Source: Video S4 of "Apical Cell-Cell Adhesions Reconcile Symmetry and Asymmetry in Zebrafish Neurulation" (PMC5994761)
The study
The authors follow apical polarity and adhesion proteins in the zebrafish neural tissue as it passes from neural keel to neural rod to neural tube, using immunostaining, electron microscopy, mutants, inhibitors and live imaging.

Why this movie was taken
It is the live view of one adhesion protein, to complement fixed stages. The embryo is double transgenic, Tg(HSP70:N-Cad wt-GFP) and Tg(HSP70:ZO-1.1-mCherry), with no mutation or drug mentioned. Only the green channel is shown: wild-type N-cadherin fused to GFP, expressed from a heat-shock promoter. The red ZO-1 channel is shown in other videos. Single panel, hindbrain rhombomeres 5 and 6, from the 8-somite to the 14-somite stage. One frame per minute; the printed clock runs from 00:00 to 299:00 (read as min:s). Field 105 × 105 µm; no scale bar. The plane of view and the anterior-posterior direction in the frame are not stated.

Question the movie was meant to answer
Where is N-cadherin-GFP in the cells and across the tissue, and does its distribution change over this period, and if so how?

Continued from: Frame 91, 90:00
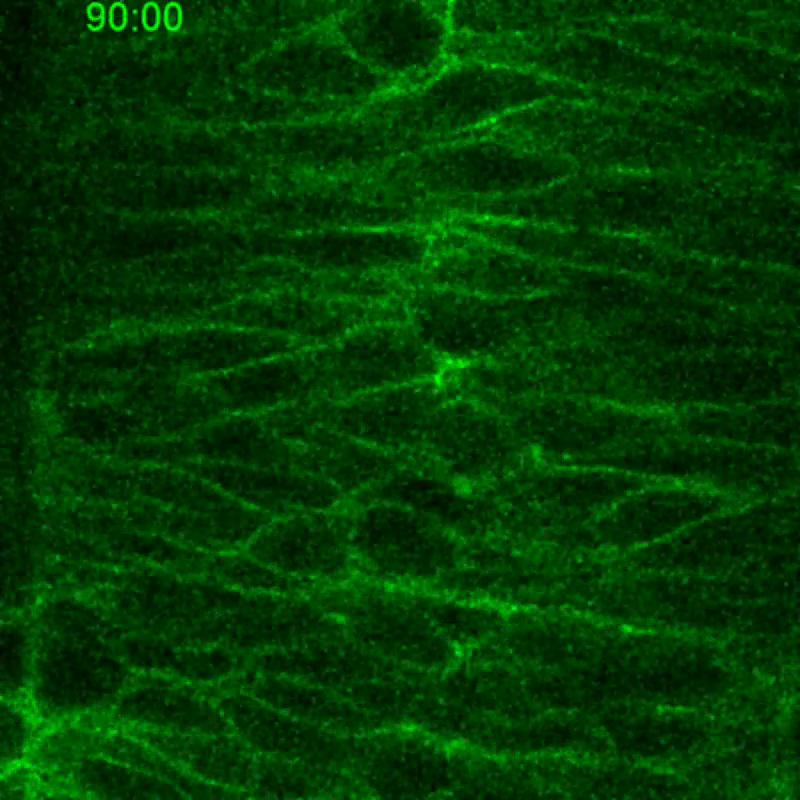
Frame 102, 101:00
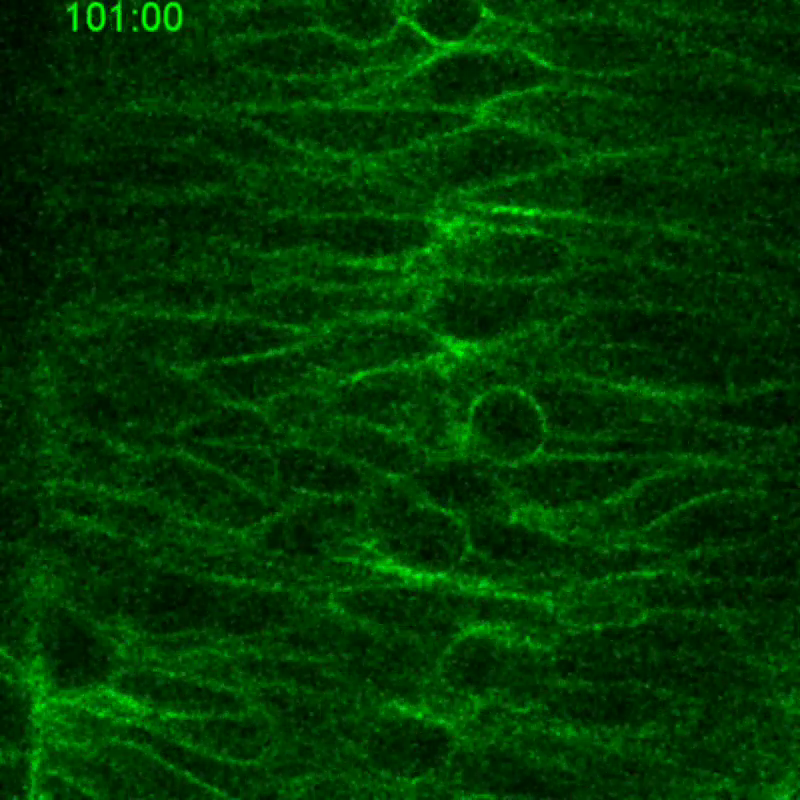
Four progenitors close to the midline are in mitosis almost together, the densest cluster so far, and two of them visibly divide. The cell with the bright midline-facing edge at 90:00 pinches at 97:00 and is two by 98:00, the first furrow caught here. Both daughters lie on the same side; the inner one keeps the bright edge, and N-cadherin also stands out along the contact between them to about 101:00.

A second cell rounds between 92:00 and 94:00, pinned between two N-cadherin foci present beforehand, so it probably keeps those grips. It stretches mediolaterally to nearly 16 µm by 98:00, and by 100:00 there is a crisp outer daughter about 10 µm across and a hazier inner one, with a N-cadherin focus between them near the midline. Cadherin 2 (N-cadherin) is known to concentrate in the furrow of midline-crossing divisions in zebrafish (PMC7774892), so this focus is probably their shared contact.

A third cell completes its ring by 94:00, and a fourth forms one by 96:00 where the Y-shaped contact stood, so that contact was not simply a settled anchor. These other two rings open by 101:00, through division or depth change.

The star-shaped junction persists, and a weaker zigzag of contacts leads from it to the next bright focus. The midline remains discontinuous, with lateral N-cadherin retained.

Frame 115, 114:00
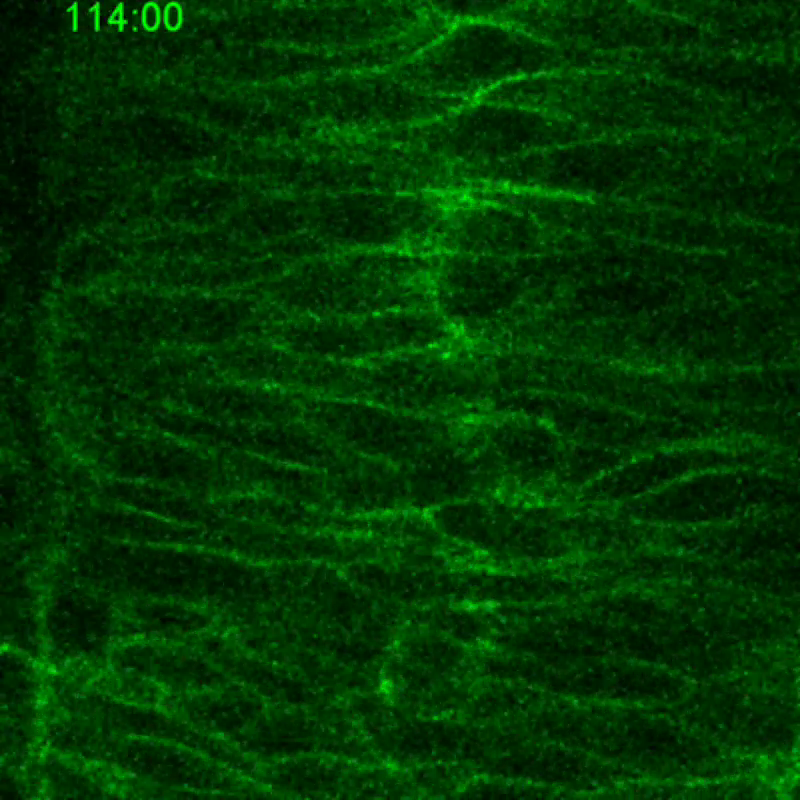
N-cadherin now links neighbouring cell ends into the longest midline run so far. Between two established foci, one of them the star-shaped junction, the weak zigzag strengthens by about 103:00 into a nearly continuous, kinked line roughly 20 µm long, still present but hazier at 114:00. Opposing tips are probably aligning and pooling cadherin, perhaps under actomyosin tension, though the earlier line's fading argues against calling this permanent. Gaps remain beyond this run, and the long lateral contact weakens into short segments, by remodelling or depth change.

The outer daughter stays round until 103:00, then flattens into a dome by 105:00 and a broader lens by 110:00, while a N-cadherin focus persists at its midline end. This fits a daughter re-elongating outward from a retained midline grip.

The other two opened rings give way to rings only 9–10 µm wide by 103:00, which makes their division more likely. One becomes a teardrop tapering to a midline contact by 110:00; the other opens into an angular profile whose bright corner lies off the midline, its fate unresolved.

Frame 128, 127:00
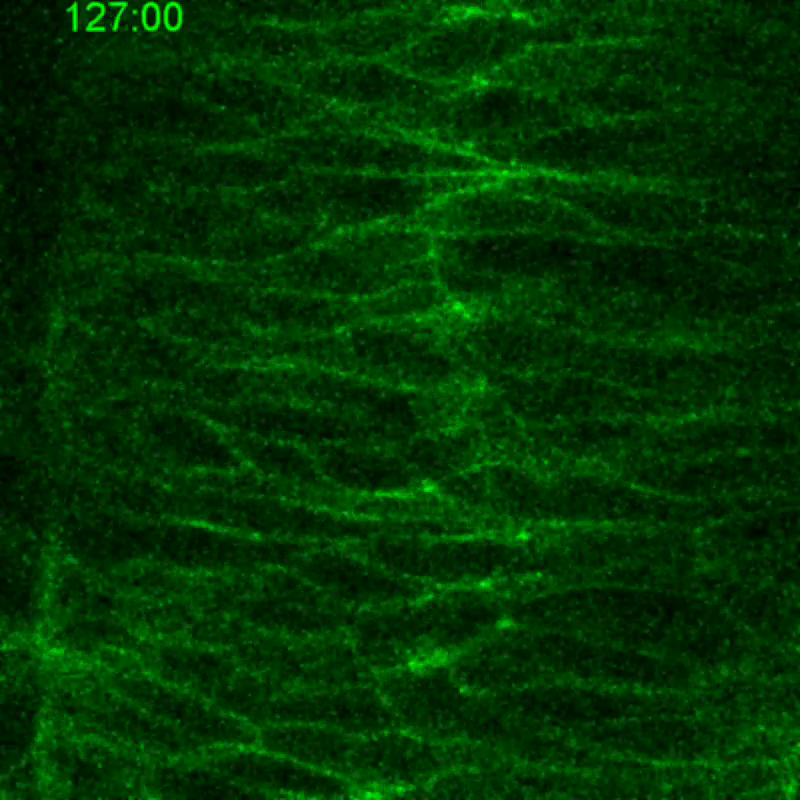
The longest midline run is proving more durable than the earlier ones: N-cadherin still joins the same two foci about 24 minutes after the line appeared. It strengthens until about 120:00, then narrows to a thinner, kinked line. Its compact focus at one end persists, and at the other several long lateral contacts converge in a fan. Opposing tips are probably being held in register there, though the line is fainter by 127:00.

Farther along, alignment lags. N-cadherin brightens at staggered segments that still lie mostly along the cells' long axis, as expected if cells from the two sides overlap. Only a hazy patch lies between these and the run, perhaps membrane seen face-on.

One progenitor near the midline is a ring at 116:00; by 120:00 a smaller ring, about 10 µm wide, lies beneath a new oblique N-cadherin contact about 12 µm long. That contact outlasts the ring. It could be a sister–sister interface after division, but no furrow is resolved. Another small round cell shifts outward by 120:00 and loses its outline, consistent with re-elongation or depth change.

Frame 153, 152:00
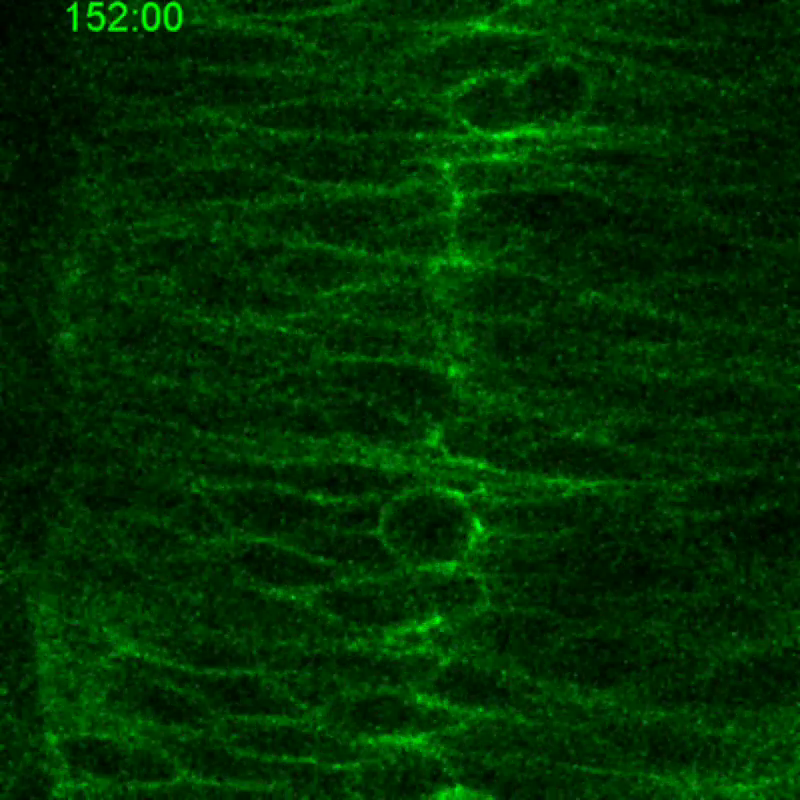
Cell ends on the two sides now meet along a straighter, longer midline, where N-cadherin is becoming consistently concentrated. The earlier run stays and straightens, while the hazy stretch beyond it resolves from about 135:00 into further foci. By 152:00 they form an uneven column roughly 27 µm long, brightest at one end. Progressive alignment of tips probably explains this better than the face-on membrane I suggested at 127:00. Farther along, a bright oblique contact persists, so alignment is still incomplete, and lateral N-cadherin remains.

Beyond the run, a progenitor forms a ring about 14 µm across by 144:00. By 152:00 it is about 18 µm long mediolaterally, with a notch dividing it into two lobes: very probably a cleavage furrow, the clearest so far, giving side-by-side daughters.

Another progenitor rounds between 140:00 and 148:00. Its midline-facing N-cadherin focus, already present at 131:00, stays bright throughout, strong evidence that entering mitosis need not release this grip. It has not divided.

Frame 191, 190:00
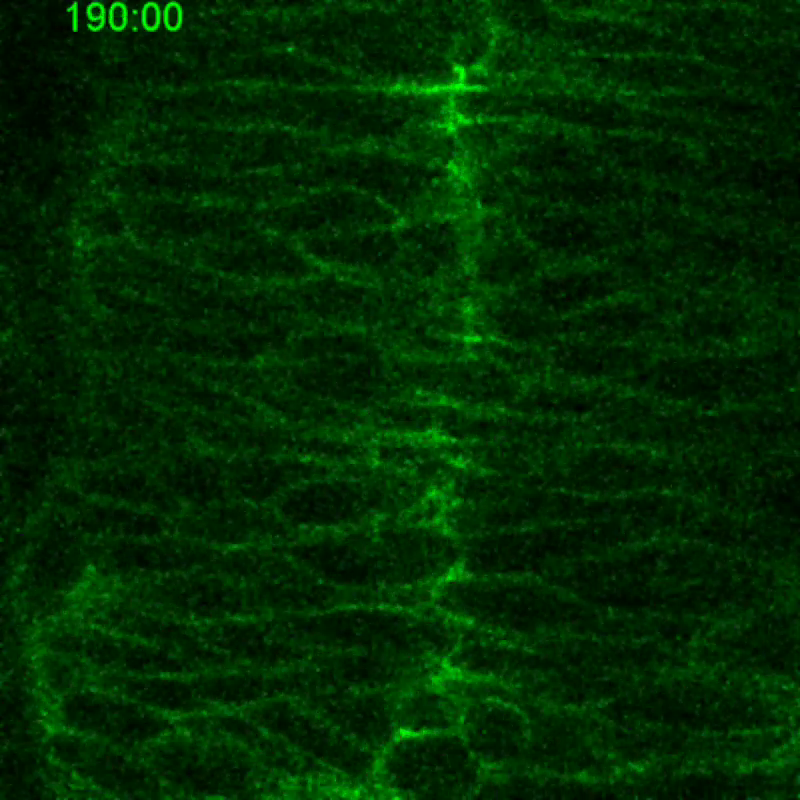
The midline is now the tissue's main site of N-cadherin accumulation, about three times the lateral contacts against 2.3 times at 152:00, and it survives a burst of division. The uneven column becomes a narrow, almost continuous line about 38 µm long, and foci farther along fall roughly in line with it, still staggered and with gaps. Opposing cell ends are probably aligning into a common apical interface.

The notched cell completes division: by 154:00 two daughters lie side by side with a N-cadherin focus where they touch. The focus outlasts their rounding, shifts about 4 µm toward the line by 169:00 and becomes part of it, so a sister contact probably helped build this stretch. The next progenitor rounds directly against that focus by 161:00 and by 170:00 is two cells flanking the midline.

Two more divisions cross the midline. A ring about 12 µm wide stretches to nearly 16 µm by 181:00 and is two cells by 183:00, with a bright N-cadherin arc between them; by 184:00 a hazy round cell beside the line gives way to two profiles 8–9 µm wide with N-cadherin between. A 17 µm outline at 171:00 holds an unequal pair by 174:00, but no round mother preceded it, so these may be overlapping neighbours. By 190:00 the line runs straight past. Divisions may briefly distort the interface and then help register it, but this movie cannot show that they cause it.

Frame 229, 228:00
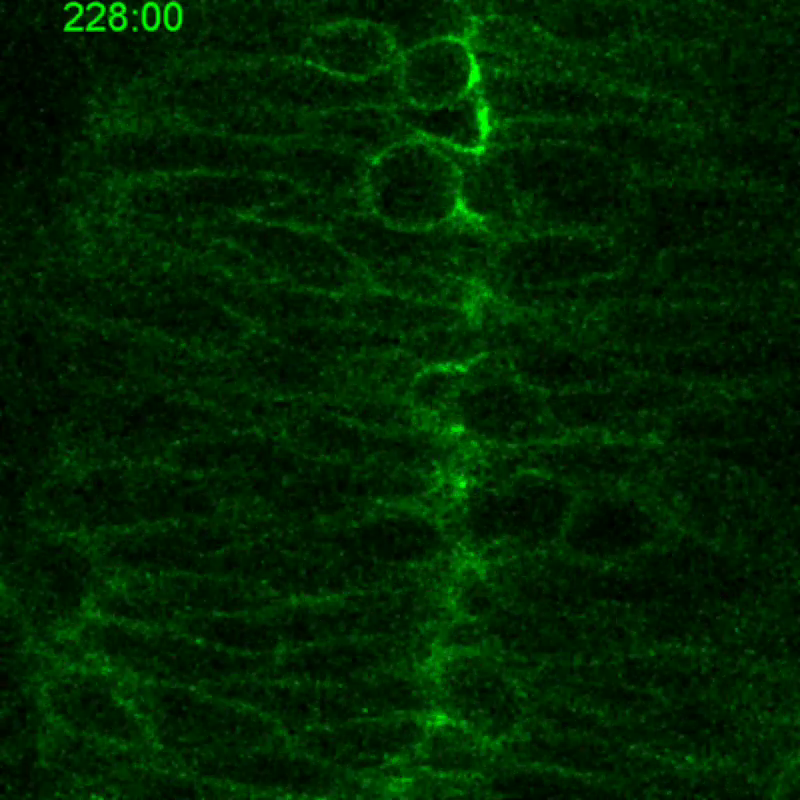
The midline interface now holds N-cadherin while progenitors divide against it, and daughters do not always end up on opposite sides. One cell is a 14 µm ring at 196:00, stretches across the midline to 16 by 10 µm with a notch by 203:00, and one minute later is two round daughters flanking it with N-cadherin between them, another clear midline-crossing division.

Elsewhere, a progenitor round at 215:00, its midline-facing edge already bright, becomes two-lobed at 218:00 and separates by 219:00 into an outer cell and a wedge-shaped inner one, both on the same side. The inner one carries the bright midline edge, while the outer is weakly outlined. Its neighbour, attached to a bright midline focus while it rounds into a lens, repeats this by 226:00. Mediolateral division therefore need not cross the midline, and in such cases the inner daughter inherits the midline grip.

Another ring, about 12 µm, abuts a midline focus already present at 222:00. Where divisions crowd, the line is interrupted and bowed; farther along, formerly staggered foci merge into a hazier column about 40 µm long. Lateral contacts persist faintly.

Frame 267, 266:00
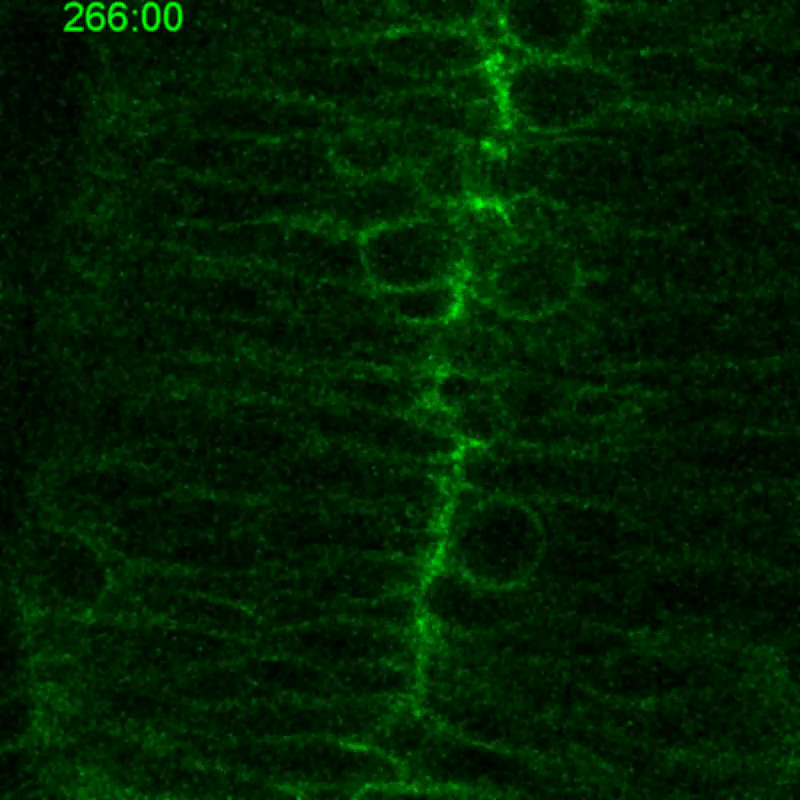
The midline interface matures unevenly: where divisions are sparse, cell ends settle into a narrow adhesive seam, while it stays broken where progenitors crowd in to divide. The hazy column seen at 228:00 sharpens from about 241:00 into a nearly continuous line about 35 µm long, persisting to 266:00 as lateral N-cadherin remains faint. Opposing apical ends are probably lining up in register; no lumen is visible.

A cell beside this seam is already rounded at 229:00, about 20 µm out and pressed against a rounded neighbour. It moves roughly 13 µm toward the seam by 253:00, then stays there as an 11–12 µm ring to 266:00 without dividing. Rings I could follow to division earlier took about 10 minutes, so more than 35 minutes of roundness does not fit ordinary mitosis; it could be a prolonged mitosis or an interphase cell body drawn to the apical side. Its outline is much fainter than the seam, so N-cadherin is now strongly polarised to the midline.

In the broken stretch, a 12 µm ring at 253:00 stretches mediolaterally by 255:00 and leaves, by 257:00, a small inner profile carrying the bright midline edge, probably a daughter. Its sister is not resolved: the rounded profile outside it by 260:00 comes from a neighbouring lens. A broader oval at 247:00 simply opens again.

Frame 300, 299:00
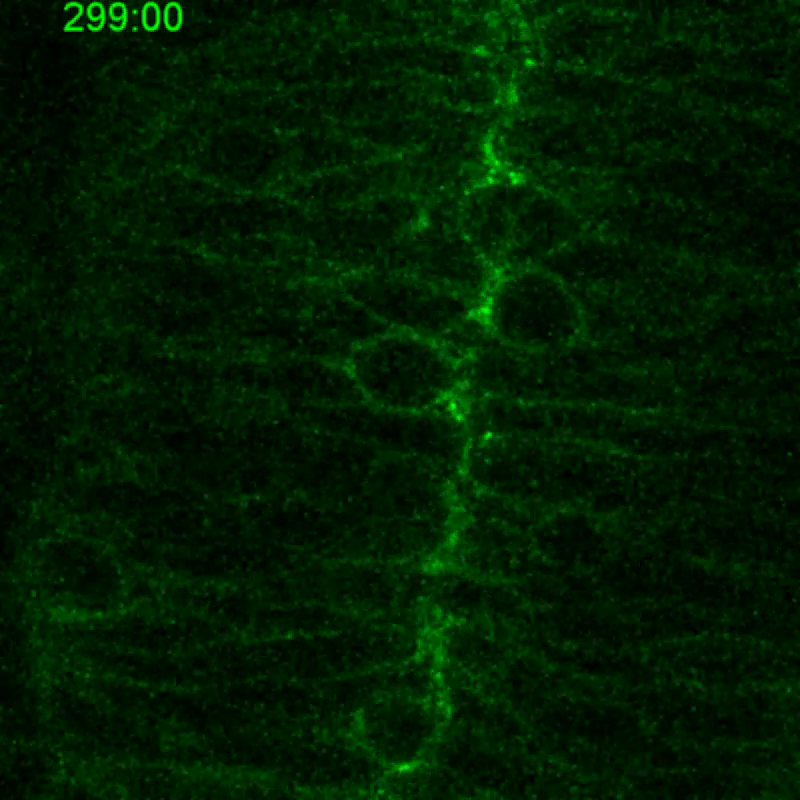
By the end, N-cadherin has shifted from outlining whole progenitors to concentrating where their apical ends meet: the midline is about four times brighter than the lateral contacts, which began nearly equal to it. A mostly continuous midline now spans nearly the whole field, while lateral contacts remain thin and faint. The formerly broken stretch is better aligned, but the seam seen at 266:00 has a small gap at 299:00, so it is still labile or partly out of plane. No lumen is visible.

Division continues within this interface. At the far end of the seam, a 12–13 µm ring present at 272:00–277:00 gives way by 280:00 to two side-by-side profiles with bright N-cadherin between them, probably sisters. In the crowded stretch, a ring at 277:00 stretches obliquely by 279:00 and divides by 280:00–281:00 into two cells on the same side, the inner one against a midline focus, again showing unequal inheritance of the grip. The cell that settled against the seam by 253:00 is still round and undivided at 287:00, which makes an ordinary mitosis very unlikely. By 299:00 two more rounded cells abut bright foci from opposite sides. Apical adhesion probably keeps tissue cohesive through mitosis, though this movie does not test that.

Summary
Zebrafish hindbrain progenitors adhere through N-cadherin, which binds its counterpart on the neighbouring cell and couples to actin. At 00:00 the N-cadherin fusion outlines long interdigitating cells along their flanks, with only a broken zigzag where the two sides meet. From about 27:00 to 90:00, contacts near the middle gather, spread and re-form, so early gains there are labile. A more durable run links cell ends after about 103:00, although other contacts remain staggered at 127:00. By 190:00 the run is a narrow line about 38 µm long, and by 299:00 a mostly continuous midline spans nearly the whole field while lateral contacts are faint. Opposing cell ends are probably aligning into a shared apical interface, perhaps under actomyosin tension.

Progenitors divide throughout, rounding within minutes and often stretching mediolaterally. Some daughters flank the midline (181:00–184:00, 203:00–204:00); others lie on one side (97:00–98:00, 217:00–219:00, 225:00–226:00). No lumen is visible.

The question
N-cadherin-GFP lies at cell outlines, and its distribution changes from widespread lateral contacts to strong enrichment at the midline. The change is gradual and patchy: midline contacts are about 1.1 times as bright as lateral ones at the start, 1.6 times at 77:00, 2.3 at 152:00, 3 at 190:00 and about 4 from 266:00. The movie answers clearly for the tissue-scale pattern: midline signal rises above background until about 228:00 while lateral signal and the whole frame fade, which uniform bleaching would not produce. It answers only partly at the subcellular level. This channel alone cannot confirm apical identity, although the companion ZO-1 view of the same field shows ZO-1 gathering along the same line. The movie cannot separate movement of existing protein from selective lateral loss or local delivery. Heat-shock expression may also differ from endogenous N-cadherin, but a Cadherin 2 (N-cadherin) reporter expressed from a bacterial artificial chromosome also shifts from low, membrane-wide signal to a near-continuous midline domain between 11 and 17 somites in anterior spinal cord (PMC7774892).

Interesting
1. Some divisions leave both daughters on one side, with only the inner one holding the bright midline edge (97:00–98:00, 217:00–219:00, 225:00–226:00, 279:00–281:00). Unequal inheritance of apical adhesion could bias daughter fate or later attachment. Confidence is fairly high that these divisions stay on one side in this plane, low for any effect on fate. Sparse membrane and nuclear labelling in 3D, with ZO-1 and a fate reporter, would test it.

2. A midline-facing N-cadherin focus persists while a progenitor rounds (131:00–152:00), and rounded cells abut foci at 299:00. Retained adhesion may anchor mitotic cells and preserve tissue cohesion. Confidence is fairly high for persistence, low for function. Mosaic labelling would show which cell owns the focus; laser cutting or acute N-cadherin loss would test anchoring.

3. Divisions may both interrupt and build the interface. The midline is broken where they crowd (228:00–266:00), yet a focus formed between sisters at 154:00 outlasts their rounding and joins the line by about 169:00. N-cadherin is known to concentrate in the furrow of midline-crossing divisions (PMC7774892). Confidence is moderate for the association, low for cause. Blocking division and measuring seam continuity in 3D would separate these.

